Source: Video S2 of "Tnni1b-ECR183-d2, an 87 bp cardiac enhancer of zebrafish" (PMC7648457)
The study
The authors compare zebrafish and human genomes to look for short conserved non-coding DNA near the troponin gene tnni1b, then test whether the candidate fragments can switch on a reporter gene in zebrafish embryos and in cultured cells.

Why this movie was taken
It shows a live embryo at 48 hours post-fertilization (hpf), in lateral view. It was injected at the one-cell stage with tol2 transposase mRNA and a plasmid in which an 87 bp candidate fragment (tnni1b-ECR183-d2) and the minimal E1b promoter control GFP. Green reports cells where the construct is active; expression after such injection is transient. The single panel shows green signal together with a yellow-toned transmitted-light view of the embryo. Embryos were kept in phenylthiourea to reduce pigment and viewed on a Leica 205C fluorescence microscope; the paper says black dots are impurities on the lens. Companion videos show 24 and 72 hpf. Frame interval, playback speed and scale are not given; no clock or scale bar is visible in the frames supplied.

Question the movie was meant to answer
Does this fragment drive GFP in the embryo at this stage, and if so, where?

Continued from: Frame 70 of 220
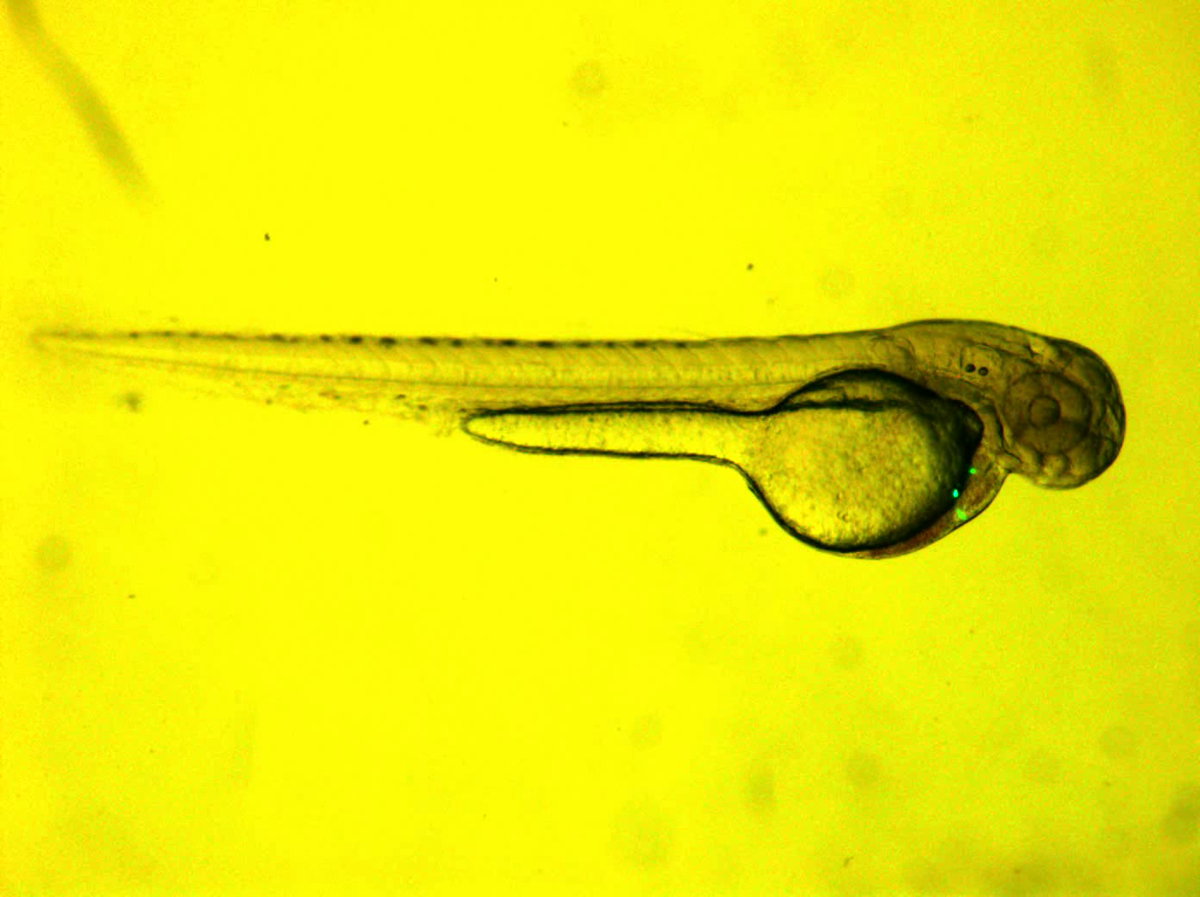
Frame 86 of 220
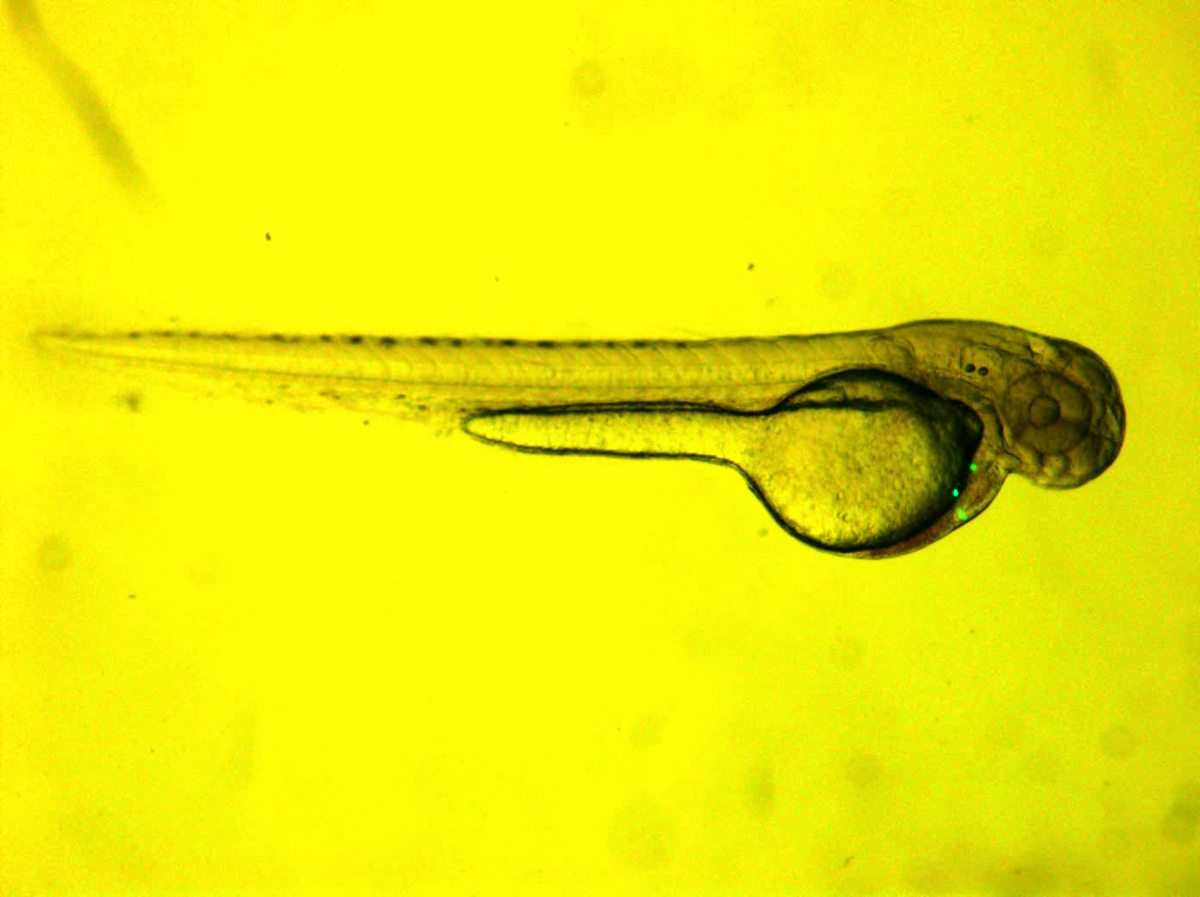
The heart wall has stretched further between the upper two GFP-positive cells, completing a third step in the same order as early in the movie: the pair close together, then partly reopened, now widely spaced. The cell nearest the head moves dorsally and becomes rounder, widening its gap from the middle cell by about a tenth, while the middle-to-ventral spacing barely changes and the head stays still. A repeatable path is what a looped heart following a fixed contraction sequence would produce, and it argues against random jostling.

Blood keeps clearing from the part dorsal to the upper cell, while the chamber beside the lower cells stays full with little change in tint. The stretch therefore coincides with continued emptying on the gill-arch side, and a shortening ventricle that pulls its junction with the full atrium dorsally is the likelier cause than further filling. Turning of the loop remains possible, since the chambers overlap.

The same three cells stay bright, so the reporter pattern is stable while the tissue carrying it moves.

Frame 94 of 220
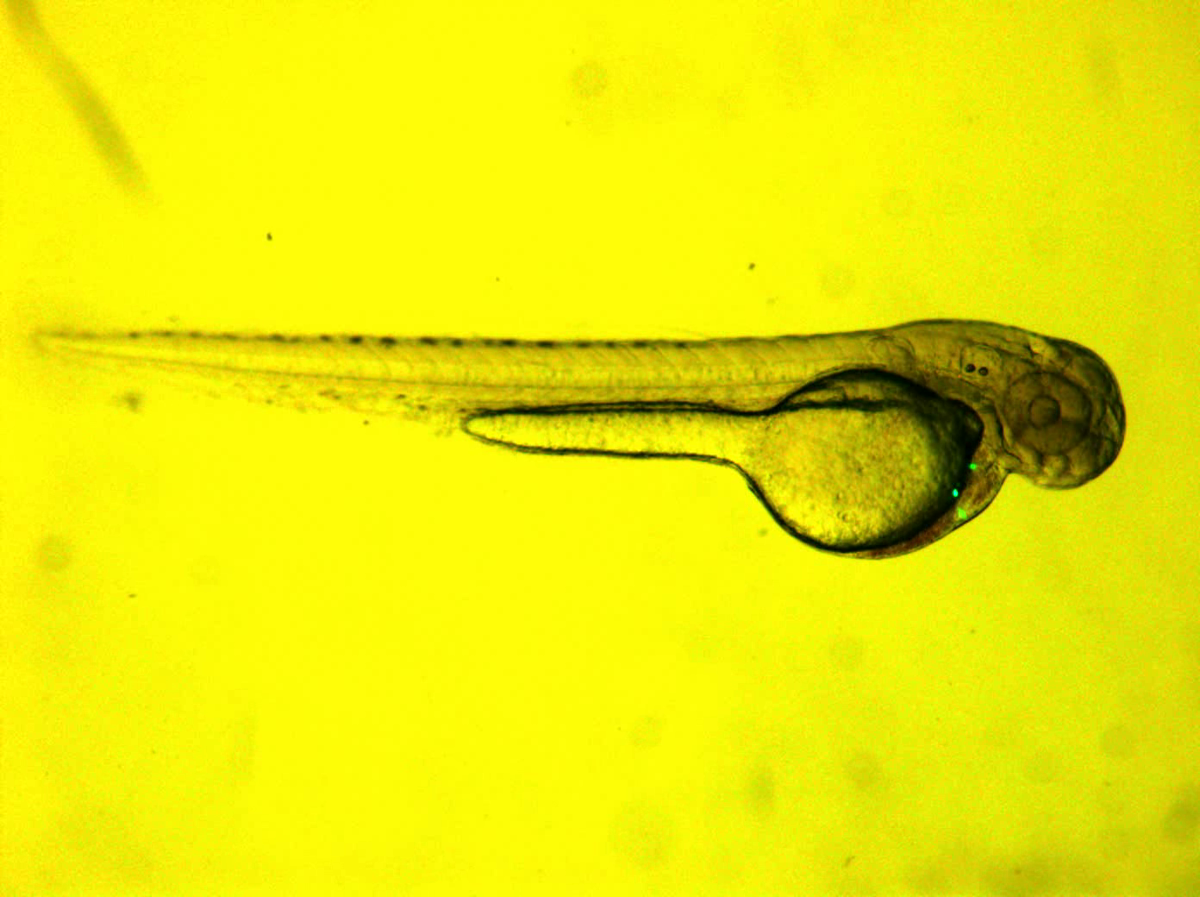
The heart has probably begun another emptying of the chamber beside the GFP-positive cells, again from its venous end. Blood tint clears next to the ventral cell, draws toward the head, and returns slightly in the part dorsal to the upper cell. Contraction that starts at an atrial inflow and pushes blood toward the ventricle would give this order, though rotation of the chamber away from the yolk could widen the pale strip too.

The cell nearest the head goes from round to flattened while its distance from the middle cell hardly changes, so it is squeezed or turned in place. The ventral cell becomes more compact.

This is the fourth step to recur in the same order, and it closely matches the earlier flattened pose. The fine image grain does not recur with the pose, so these are fresh views of the heart and not a replayed clip, and the repeat counts as evidence for a cycle. Each view may still come from a different beat, so the order of views need not be the order within one beat.

The same three cells stay bright.

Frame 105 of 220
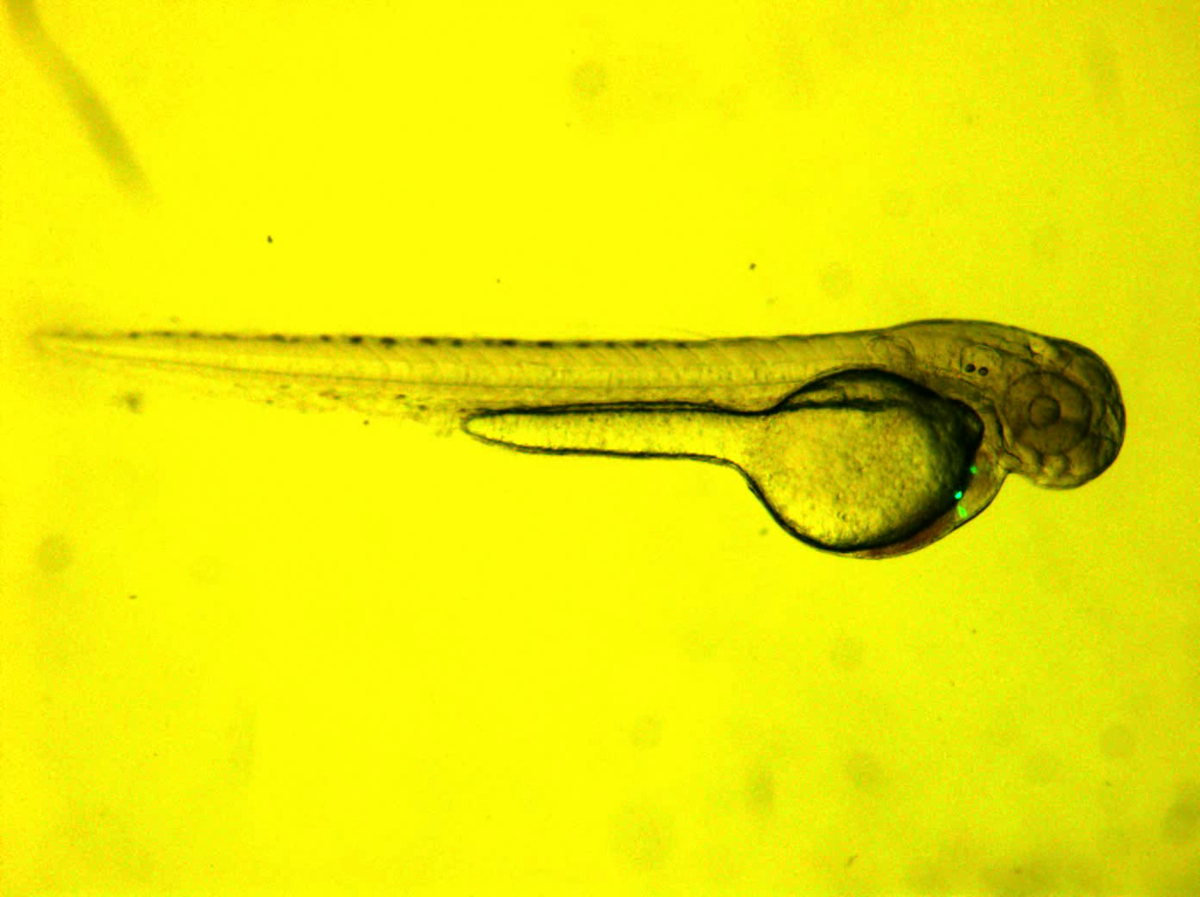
The heart has probably just expelled blood from the chamber beside the GFP-positive cells into the part dorsal to them. The dense tint on the head side of the row clears while the region toward the gill arches darkens, and blood stays pooled over the ventral yolk, so the venous reservoir upstream remains stocked. In other 48-hour embryos a ring of endocardial cells marks the atrioventricular boundary, and cushions more than one cell thick are described by 72 hours (PMC406391). Backflow at 40–50 hours is already lower than at earlier stages (PMC3751826).

The wall shortens unevenly as blood leaves: the upper two cells draw together by under a tenth, the middle and ventral cells by about a fifth. The ventral cell meanwhile looks larger and slightly longer, so it has probably turned broadside or spread, and simple shortening of that cell does not explain it.

The upper cell dims again, as in the earlier emptied poses, which fits renewed cover or defocus and not GFP loss. The chamber has now looked emptied three times, counting the opening view, which strengthens the case for a repeating heart cycle.

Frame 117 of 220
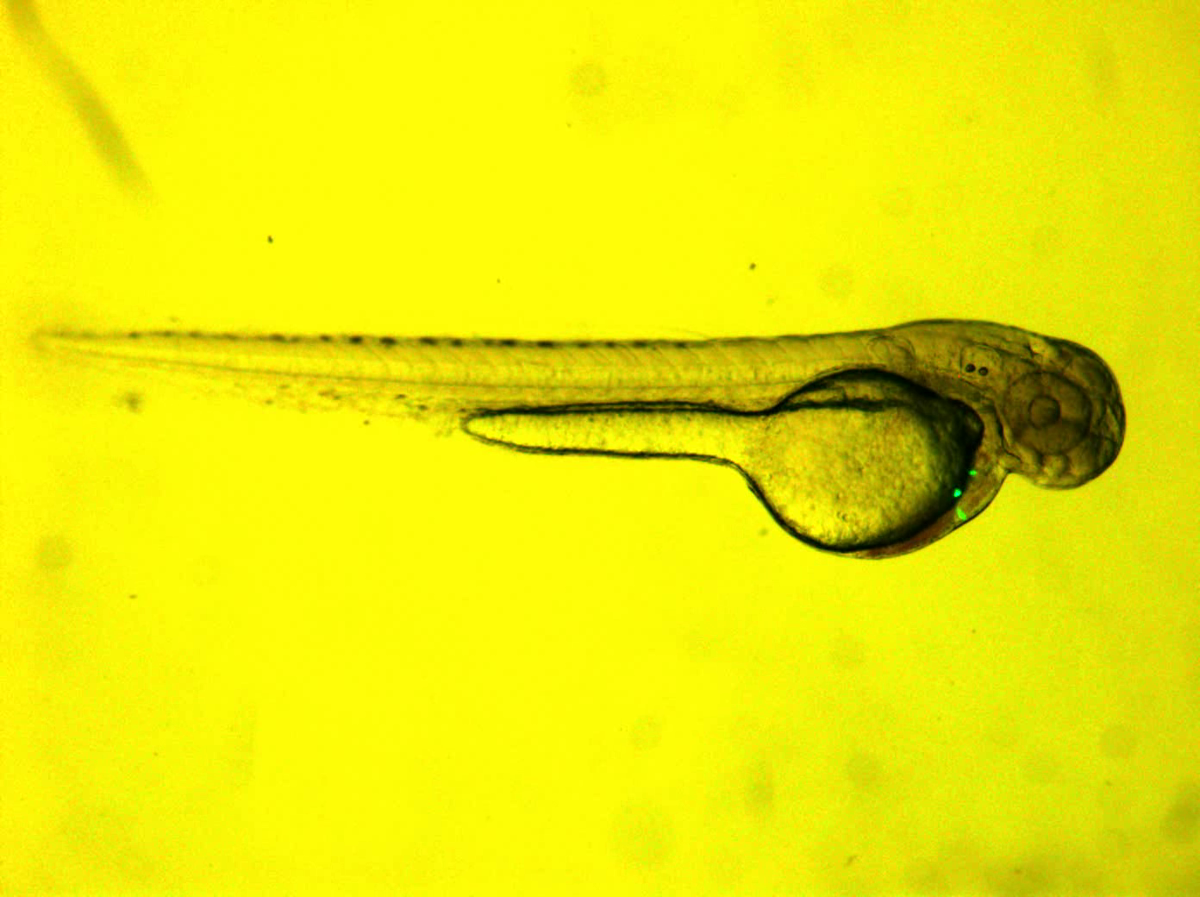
The chamber beside the GFP-positive cells has probably begun to refill after emptying, as blood tint reappears near the ventral cell on the side of the venous pool while the part dorsal to the upper cell stays dark. The heart wall changes length in opposite directions along the row: the cell nearest the head flattens and moves ventrally while the middle cell shifts dorsally, closing their gap by roughly an eighth, and the middle-to-ventral gap widens by about a quarter. The head stays still.

In other zebrafish embryos, excitation spreads from the sinus venosus toward the outflow tract, with a delay between atrium and ventricle by 48 hours (PMC8371477). That delay would leave a time when a filled ventricle has not yet ejected and the atrium is already relaxing, much like the state here. Neighbouring segments can then shorten and stretch together, although twisting of the loop would look similar.

The ventral cell is narrower and more tilted than before, so its shape follows the wall's motion and not a lasting change in the cell. This pose has now recurred in the same order, and the same three cells stay bright.

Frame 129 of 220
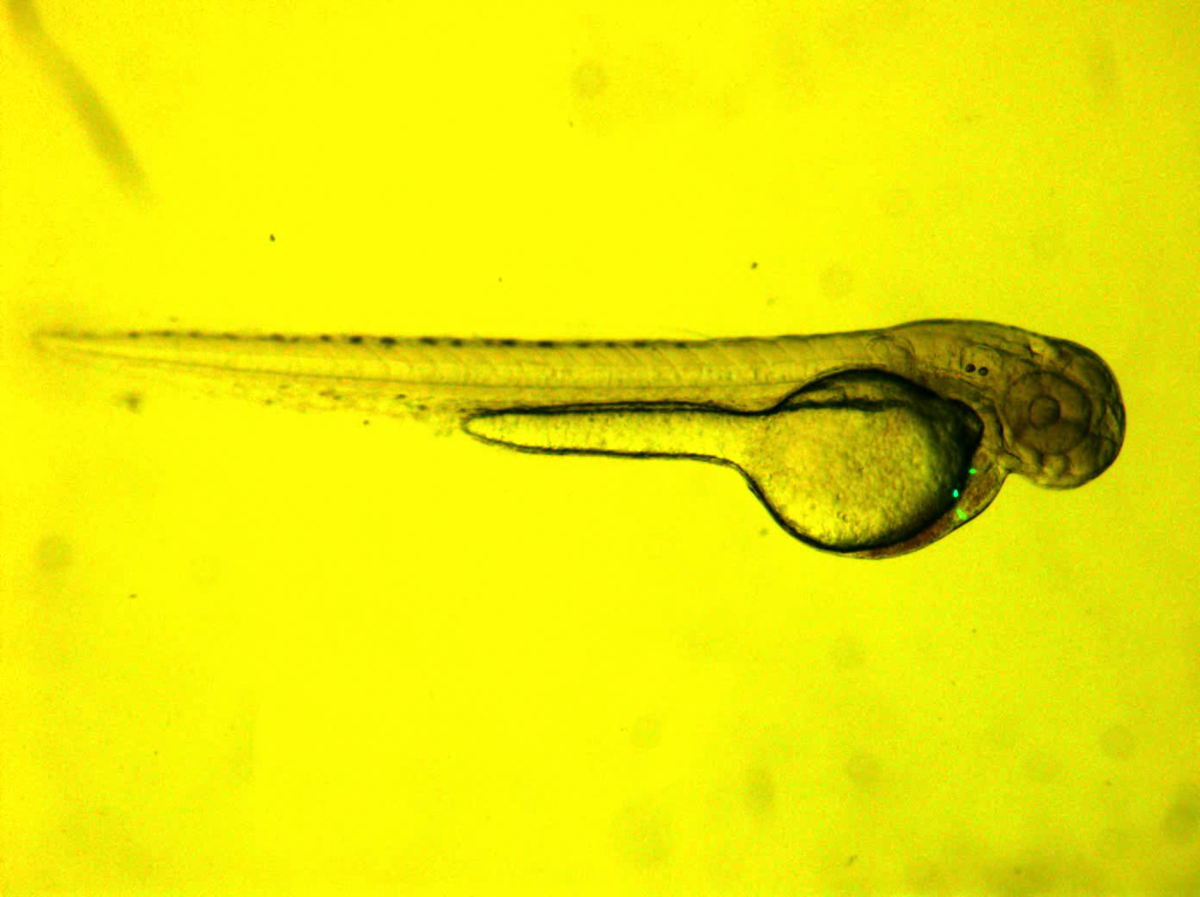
The heart is probably still filling the chamber beside the GFP-positive cells while the part dorsal to them empties: blood tint deepens and spreads across the head side of the row and fades toward the gill arches. The wall carrying the upper two cells lengthens slightly. Their gap grows by somewhat under a tenth and the middle cell narrows, but the ventral cell hardly moves and the head stays still.

In cardiomyocytes generally, relaxation follows calcium removal into the sarcoplasmic reticulum and out of the cell; troponin I then restores its block on actin–myosin interaction, and the softened wall yields to inflowing blood. That would explain stretch accompanying filling here, while the dorsal part, if it is the ventricle, would be in the opposite, contracting state. Calcium is not imaged, and rotation could also turn the middle cell edge-on.

The middle cell changes outline more than its neighbours, so loading or viewing angle probably differs along the wall. This filling pose recurs in the same order as before. The same three cells stay bright, and the faint speck by the middle one is visible again.

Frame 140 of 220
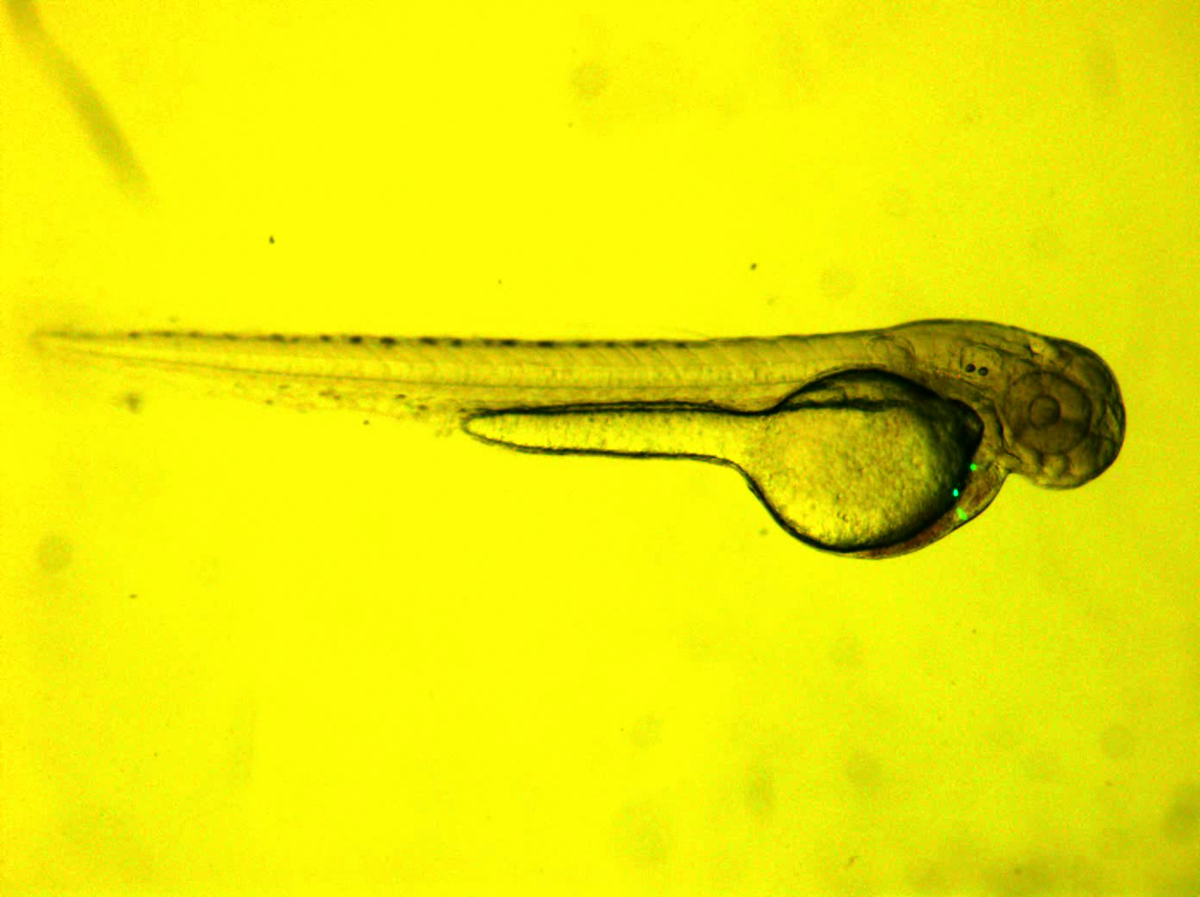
The heart wall is stretching mainly between the upper two GFP-positive cells, probably because a contracting neighbour pulls on it. The cell nearest the head shifts dorsally and becomes rounder, widening its gap from the middle cell by roughly an eighth. The middle-to-ventral spacing stays nearly constant and the head holds still, so the strain is local. Blood tint goes on clearing dorsal to the upper cell, while the chamber beside the lower cells stays full and unchanged, so ejection from the dorsal part is a likelier source of the pull than further filling.

In embryonic hearts generally, cadherin-based junctions join cardiomyocytes and pass tension from contracting cells to relaxed neighbours. A GFP-positive cell could therefore be moved this way without shortening itself, and endocardial cells or pericardium could be carried too. A turn of the looped heart would also shift this cell.

This widely spaced pose recurs in the same order as before, again in a fresh view of the heart. The same three cells stay bright.

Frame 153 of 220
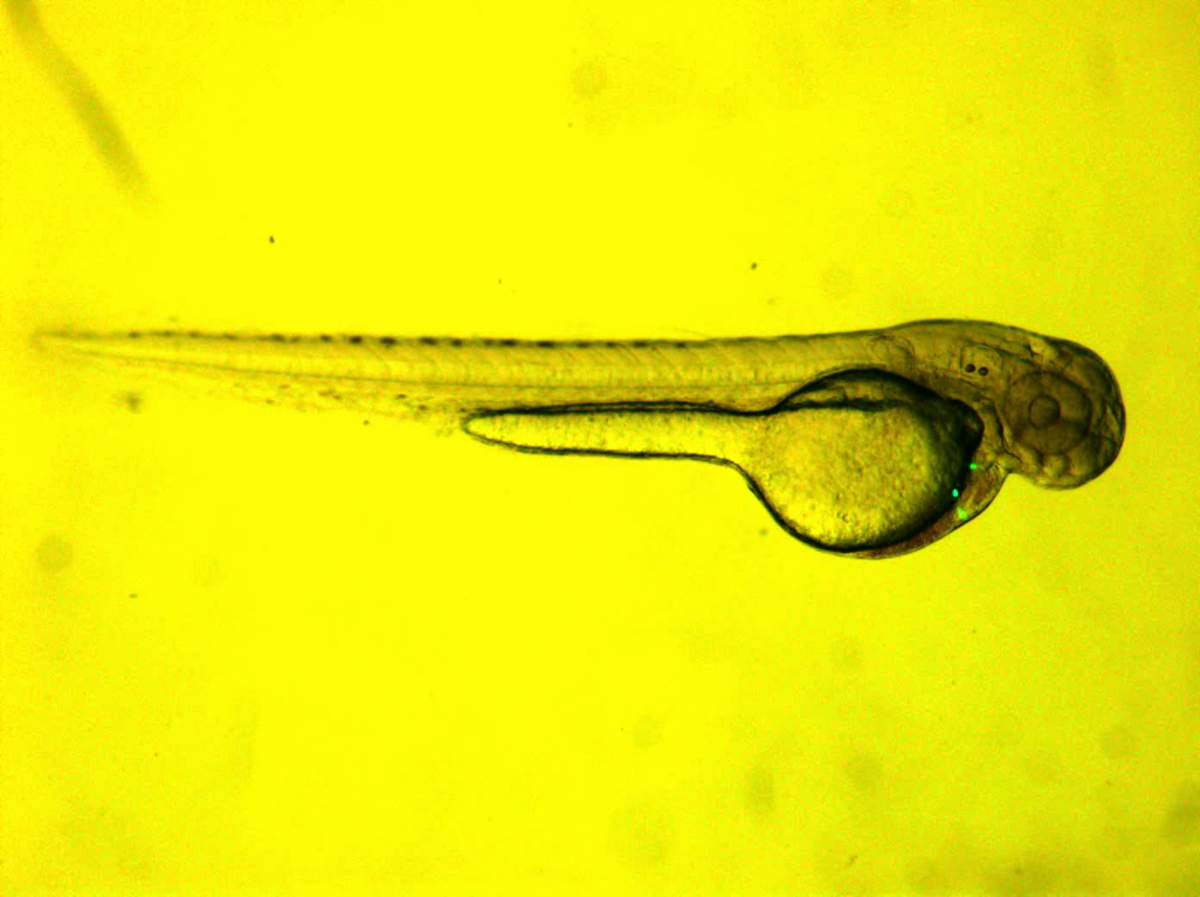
The heart has probably reached the onset of emptying in the chamber beside the GFP-positive cells. Blood tint clears next to the ventral cell, at the chamber's venous end, while it stays dense toward the head, and the part dorsal to the upper cell darkens slightly. The upper cell goes from round to flattened while the gap to the middle cell barely changes, so the cell is being squeezed or turned in place. The ventral cell becomes more compact and angular. A turn of the chamber could also shift the tint, but would not by itself explain the dorsal darkening.

All three cells lie along the yolk-facing side of the pericardial region. In other 48-hour embryos the inflow tract and atrium enter from this side. Together with filling and emptying that start beside the venous pool, this makes an atrial location a reasonable guess for the lower two cells; the upper one lies near the border with the dorsal part. Overlap in lateral view prevents a firm assignment.

This is the third appearance of the flattened pose, in the same order. The reporter still marks the same three bright cells.

